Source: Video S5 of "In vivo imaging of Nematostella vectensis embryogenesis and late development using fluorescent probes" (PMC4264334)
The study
The authors inject mRNA for fluorescent probes into eggs of the sea anemone Nematostella vectensis and image the living embryos, and later the polyps, by confocal microscopy. They test how well the probes serve as markers of cell structure and follow the cytoskeleton during development, alongside fixed, stained samples and electron microscopy.

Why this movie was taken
It is a close view of the cell surface in a live early embryo, where the caption places the junction of two cells; the exact stage is not stated. The embryo expresses Lifeact-mTurquoise2 (cyan), a short peptide that binds filamentous actin, fused to a cyan fluorescent protein; brighter signal means more probe, which also has a free pool in the cytoplasm. The caption says the labelled structures at the boundary are microvilli, thin actin-containing protrusions of the cell membrane. Single panel, one channel, 13 frames. No clock or scale bar is visible in the frames supplied, and the frame interval is not stated for this movie.

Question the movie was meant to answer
How do the microvilli at the cell boundary look in a living embryo, and do their shape, position or arrangement change over time?

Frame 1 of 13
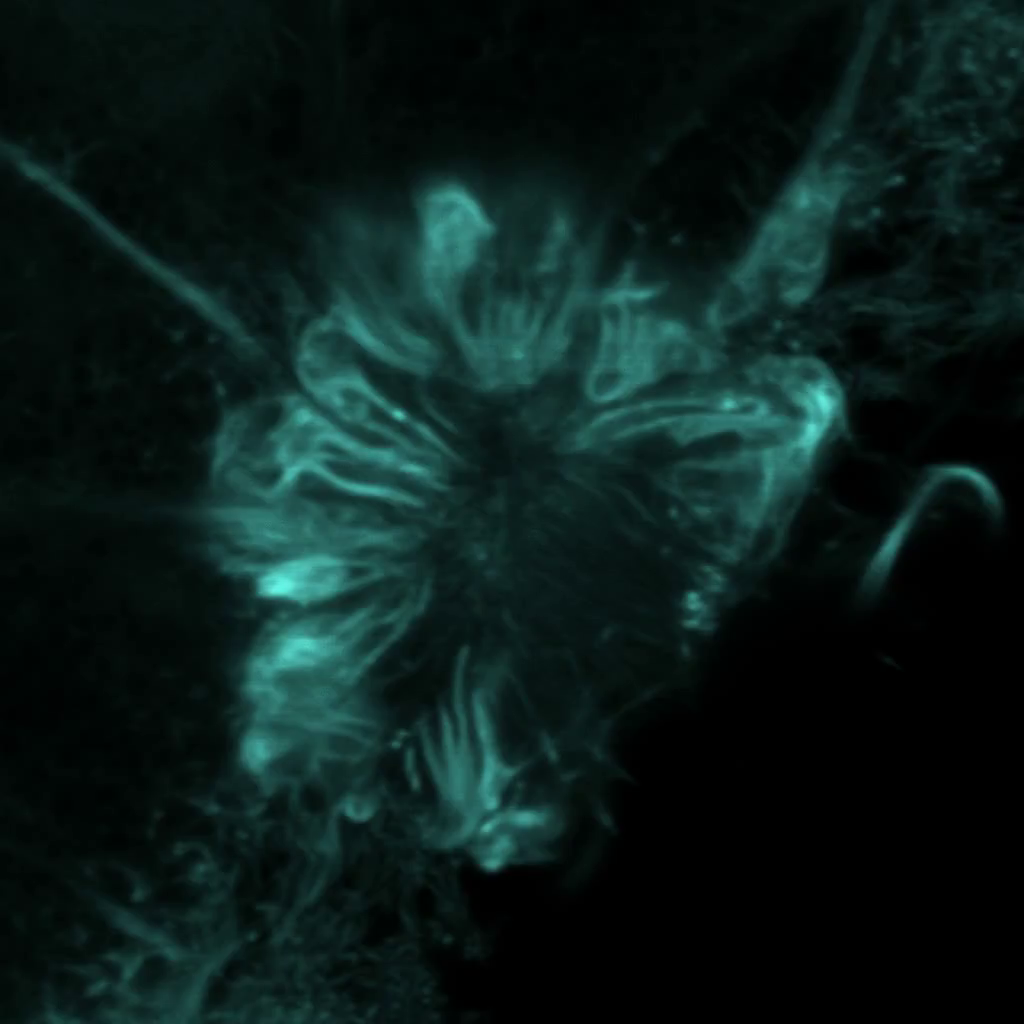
The cells of this early *Nematostella* embryo carry actin-supported protrusions where their surfaces meet. In microvilli generally, parallel bundled actin filaments stiffen a finger of membrane. Filament turnover at the tips, together with membrane and cortical tension, sets its length, and myosin in the cortex beneath can fold or pull the surface. Lifeact-mTurquoise2 marks this filamentous actin above a dim cytoplasmic pool. The movie tests whether the protrusions are a stable fringe or are continually reshaped.

At the start, the boundary is already heavily elaborated. Actin-rich protrusions ring a dim central area and point in toward it, some as slender separate fingers, others as bundles or looped, paired lines. Fine, faint actin lines radiate across that centre, so it is probably a thinly labelled cell surface and not an empty gap. The loops suggest membrane folds or sheets seen edge-on, so not every element need be a single microvillus. Probe is strongest in clumps toward the outer ends of several bundles, probably where actin is dense or protrusions overlap. Straight actin lines running away from the ring are probably cell borders, and the neighbouring surfaces carry a finer, tangled mesh, likely shorter microvilli. The radial order could reflect puckering by cortical contraction, or protrusions crowding around a shared junction; one optical section cannot decide.

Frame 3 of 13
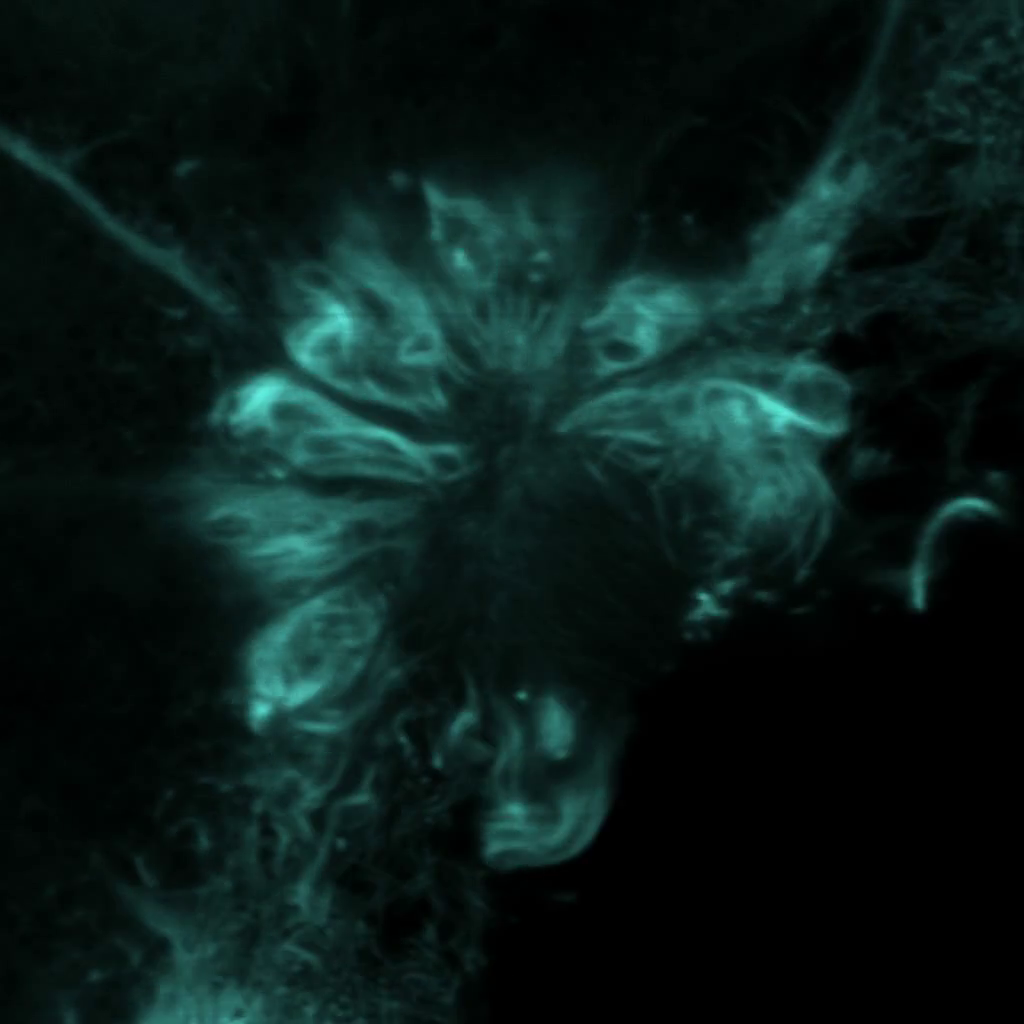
The protrusions are being reshaped quickly relative to the sampling, while the boundary keeps its radial plan. Beside the open, unlabelled space, a fan of slender, separate fingers thickens and turns wavy, then gives way to a curved, U-shaped band of parallel actin lines. On the opposite flank, one bundle rounds into an oval with curving strands inside, and neighbouring strands gather into looped lobes. Another tuft splays into a broad fan of bent filaments. The isolated hooked protrusion also changes its bend, so these processes are flexible.

Long microvilli probably bend, slide and stick side by side into tufts, with actin turnover changing their lengths; that would also explain closed outlines without the membrane folds I suggested earlier. Movement through the optical section could account for some losses. However, the short central fan and adjoining cell borders persist, arguing against a wholesale focus shift. The dim centre shows no clear closure, so this interval gives no support to progressive puckering.

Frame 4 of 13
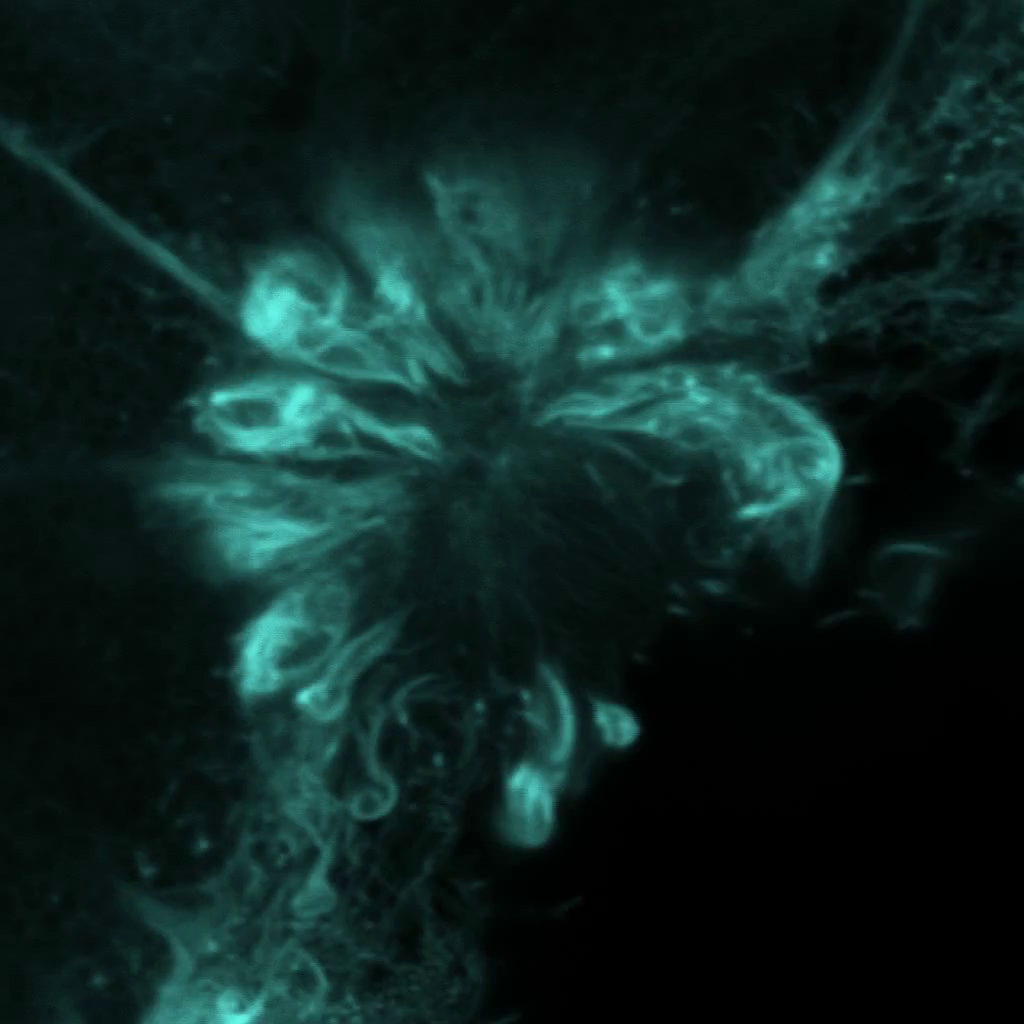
The long protrusions keep regrouping, mostly at their outer ends. Several tufts still taper toward the centre, while their outer parts round into loops with dense actin heads. The whole field, cytoplasm included, steps up in brightness here, so the heads are better judged by shape than by intensity. On the flank nearest the open space, the splayed fan gathers into one hooked bundle with a strong outer edge. The U-shaped band gives way to a curved strand, a compact plug and a separate knob, and slender hairpins and curled-tip strands appear nearby. The isolated hook dims to a thin arc, through bending out of the section or loss of actin. This fits flexible microvilli that probably zip together side by side and then buckle or coil, with overlap adding to the dense heads. The persistent inner ends may be the anchored ones, although new shapes could also be entering the optical section.

The faint actin lines across the dim centre persist. They could reflect cortical tension, but the centre still shows no clear closure.

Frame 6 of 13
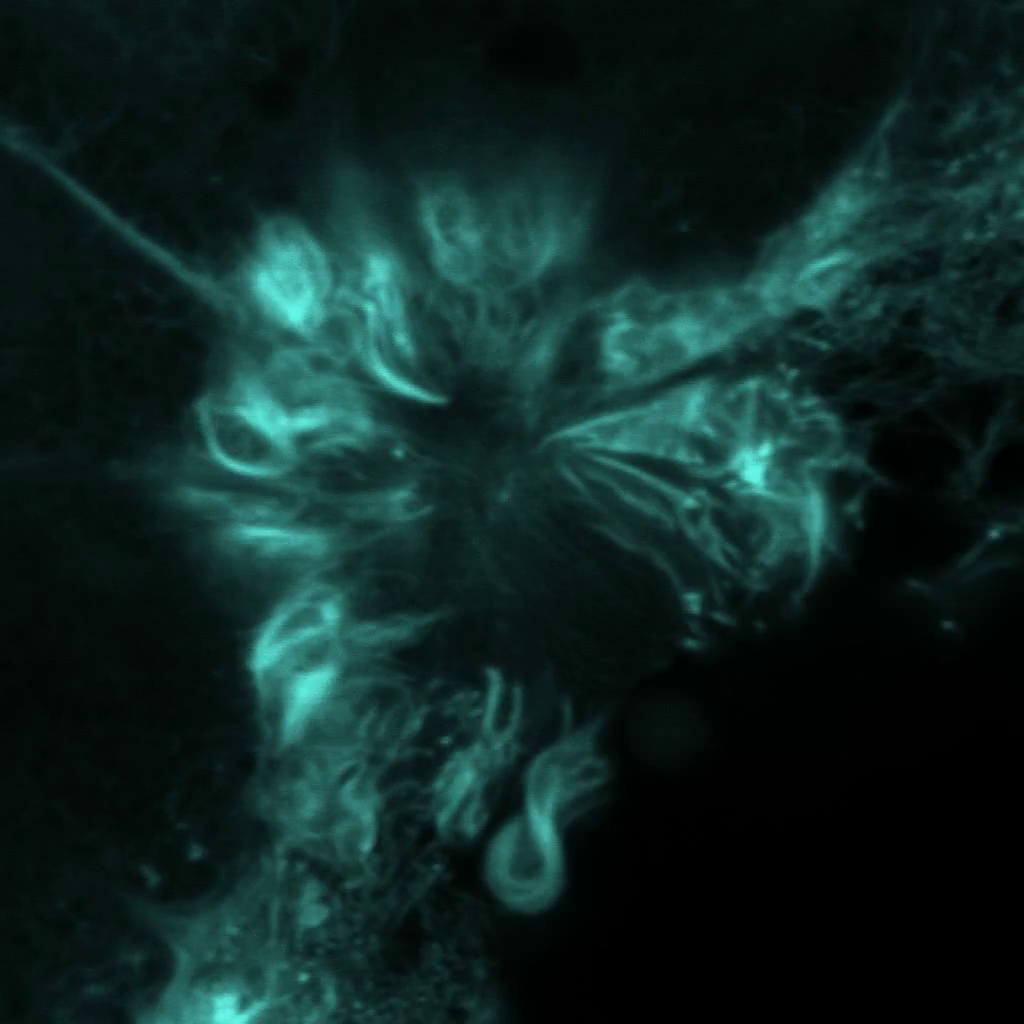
The protrusions bundle reversibly: tufts that had gathered now come apart while others coil. On the flank nearest the open space, the hooked bundle loses its strong outer edge and opens into slender fingers. These still converge near the dim centre, but their outer ends crumple around a dense actin node. Side-by-side sticking is therefore probably weak enough to undo, and the fixed convergence supports anchorage at the inner ends.

Beside the open space, a tuft curls into a hook with a ring-like tip, then a teardrop loop with a crossed neck and frayed inner end. The plug and knob I called separate were probably parts of one bent tuft cut by the optical section. Looping beside open space suggests that crowding in the plane alone is not the cause; adhesion between fingers or uneven pull at their bases could bend them.

Small curled strands become more numerous nearby, through growth, splitting or entry into focus. Cell borders hold, and the centre does not close.

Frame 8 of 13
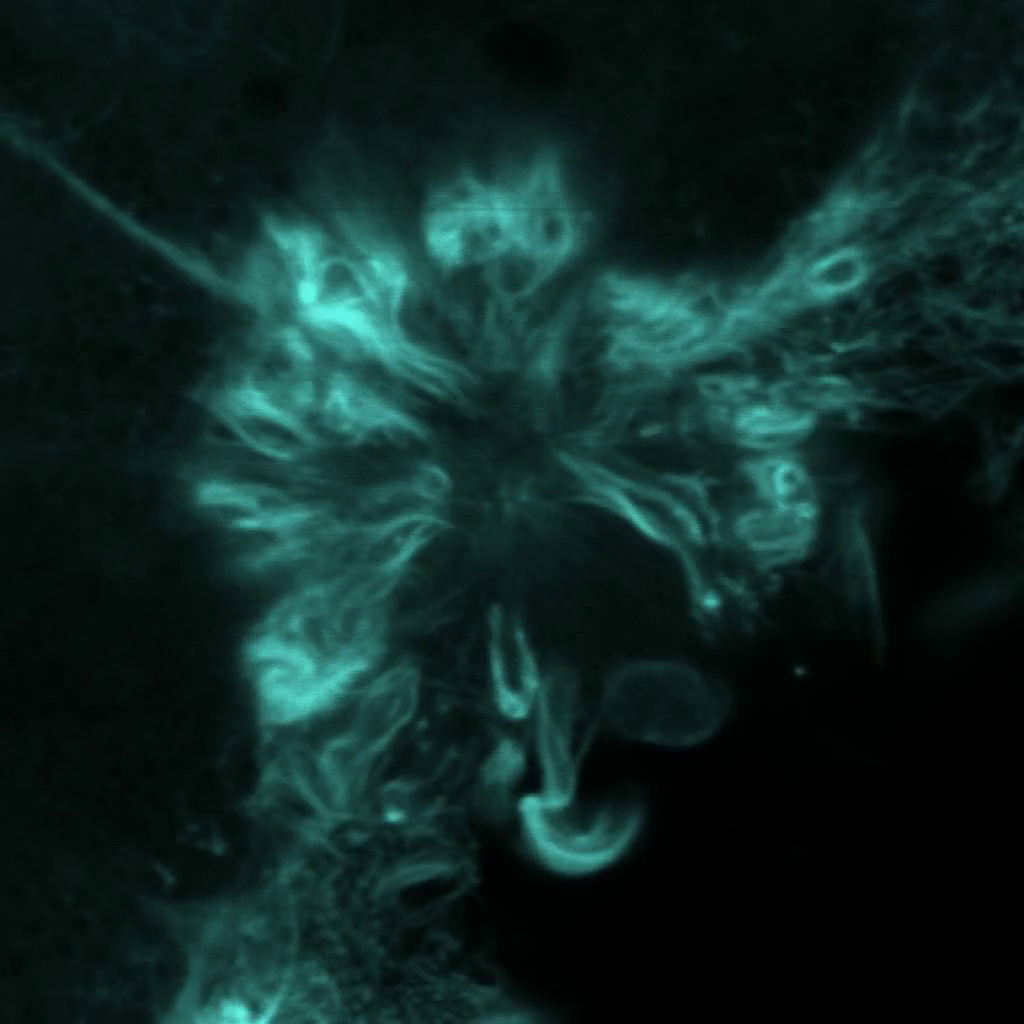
The tufts keep switching between coiled and extended states, so their looping is reversible too. Beside the open space, the teardrop loop collapses into a short sheaf, then reappears as a straight stalk turning sharply into a crescent. Such a kink fits a flexible bundle bending as its fingers slide or are pulled unevenly, although tilting through the optical section would also alter its outline. Next to it, paired strands lengthen and end as a closed hairpin.

On the flank nearest the open space, much of the broad fan disappears; its remaining fingers gather into sinuous strands, apart from a coiled outer knot. Opposite, slender strands now reach inward from dense outer masses, so inner ends also rearrange and are less fixed than I suggested.

A dim rounded body beside the stalk sharpens and shows a thin actin rim. It could be a bleb with a cortex or a polar body coming into focus. The centre remains open.

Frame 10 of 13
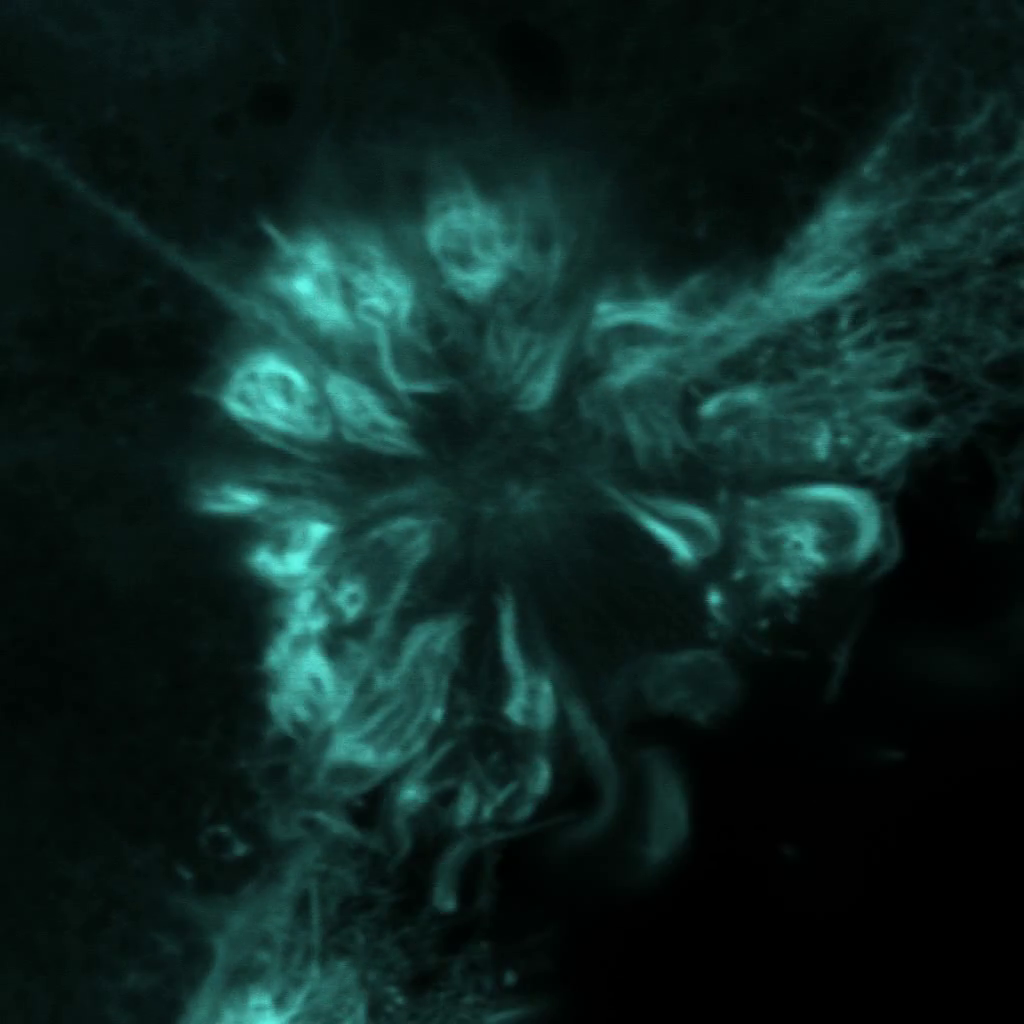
The protrusions go through another round of zipping, folding and fanning, and different tufts do so out of step, which points to local control more than one contraction of the whole boundary. On the flank across from the rounded body, a coiled outer knot breaks into a chain of dense nodes, while the loose strands beside it tighten into a leaf-shaped sheaf of nearly parallel fingers. Farther round that flank, tapering strands gather into compact ovals. On the opposite side, separate fingers first zip into one smooth arc, which then becomes a shorter, forked loop. Puncta near its outer end were there from the start, so they are not evidence that it disassembled; folding or tilting could shorten it as readily. Just beyond, labelled protrusions spread over more of the neighbouring surface, from about a third of it to nearly half, through growth, bundling or entry into focus.

Beside the open space, the crescent loosens to a dim curved band with a long, sinuous strand next to it, while the neighbouring hairpin widens, then narrows to a stalk with a folded tip. The rounded body elongates and then shrinks, so a deformable bleb now seems likelier than a polar body. The centre stays open, and the radial plan persists.

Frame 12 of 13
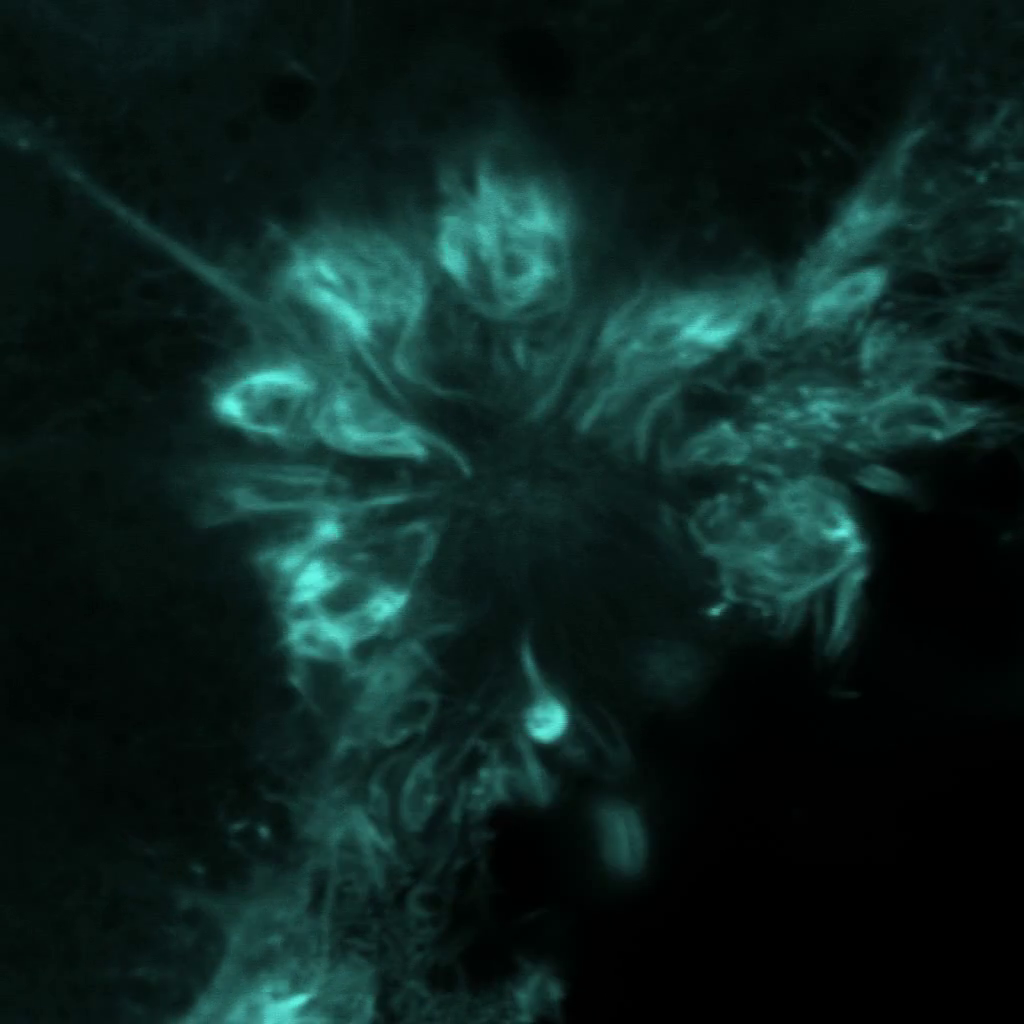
The protrusions now coil most tightly at their outer ends, and one tuft shows the sequence clearly. Beside the open space, the stalk with a folded tip becomes a teardrop, then a thin stalk carrying a compact, actin-dense ball. From teardrop to ball the head gains about half again as much signal and the neck loses about half, while the tuft's total hardly changes. Its fingers are therefore probably winding up together, concentrating existing filaments without needing new polymerisation; tilt toward the viewer could look similar. In filopodia of other cells, twist built up in the actin core can buckle and coil it (PMC8960877), a plausible mechanism here. The tuft next to it curls back into a crescent, then shows as a short rod.

Other tufts follow different courses. The forked loop disappears while the crescent on its flank rounds up and expands into a tangled basket with fingers splaying from its edge, and labelled protrusions come to cover over half of the surface beyond. Opposite, the leaf-shaped sheaf narrows and is lost, and ring-like outer nodes give way to a clumped ring. A slender strand farther round reaches inward, by straightening or growth, alongside the coiling. The rounded body blurs and fades, leaving its identity unresolved. The centre remains open, supporting local remodelling over progressive closure.

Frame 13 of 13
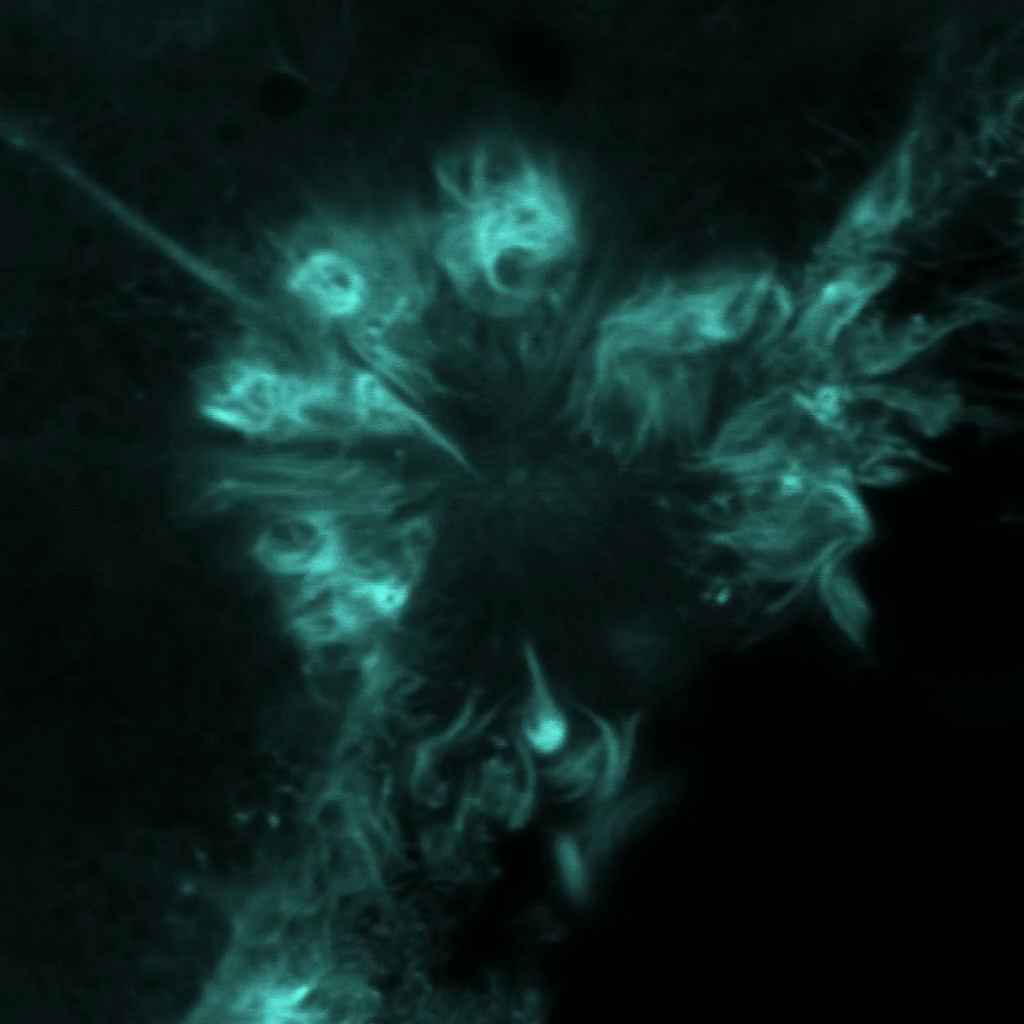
The protrusions end the movie still remodelling, with tight coiling and loosening side by side. The ball-tipped stalk keeps its compact, actin-dense head and a neck of nearly the same width, so a coiled state can outlast one sampling interval. A small notch opens in the side of the ball, but this is not clear unwinding. Around it, small curled strands give way to longer, curved fans and hooks. On the flank nearest the open space, the tangled basket loosens into wavy sheaves and a leaf-shaped bundle, as expected if adhesion between fingers is released. The neighbouring surface beyond stays about half covered by protrusions, now gathered into pointed fans.

Opposite, one elongated tuft rounds into a dense ring, while the clumped ring resolves into smaller loops. The slender inward strand straightens but keeps its course.

Across the movie, the general position and radial plan of the protrusions persist while their shapes and grouping change, without centre closure. Reversible bundling and bending, probably with actin turnover, explain this best; Lifeact alone cannot separate motor pulling, adhesion and polymerisation, or exclude some movement through focus.

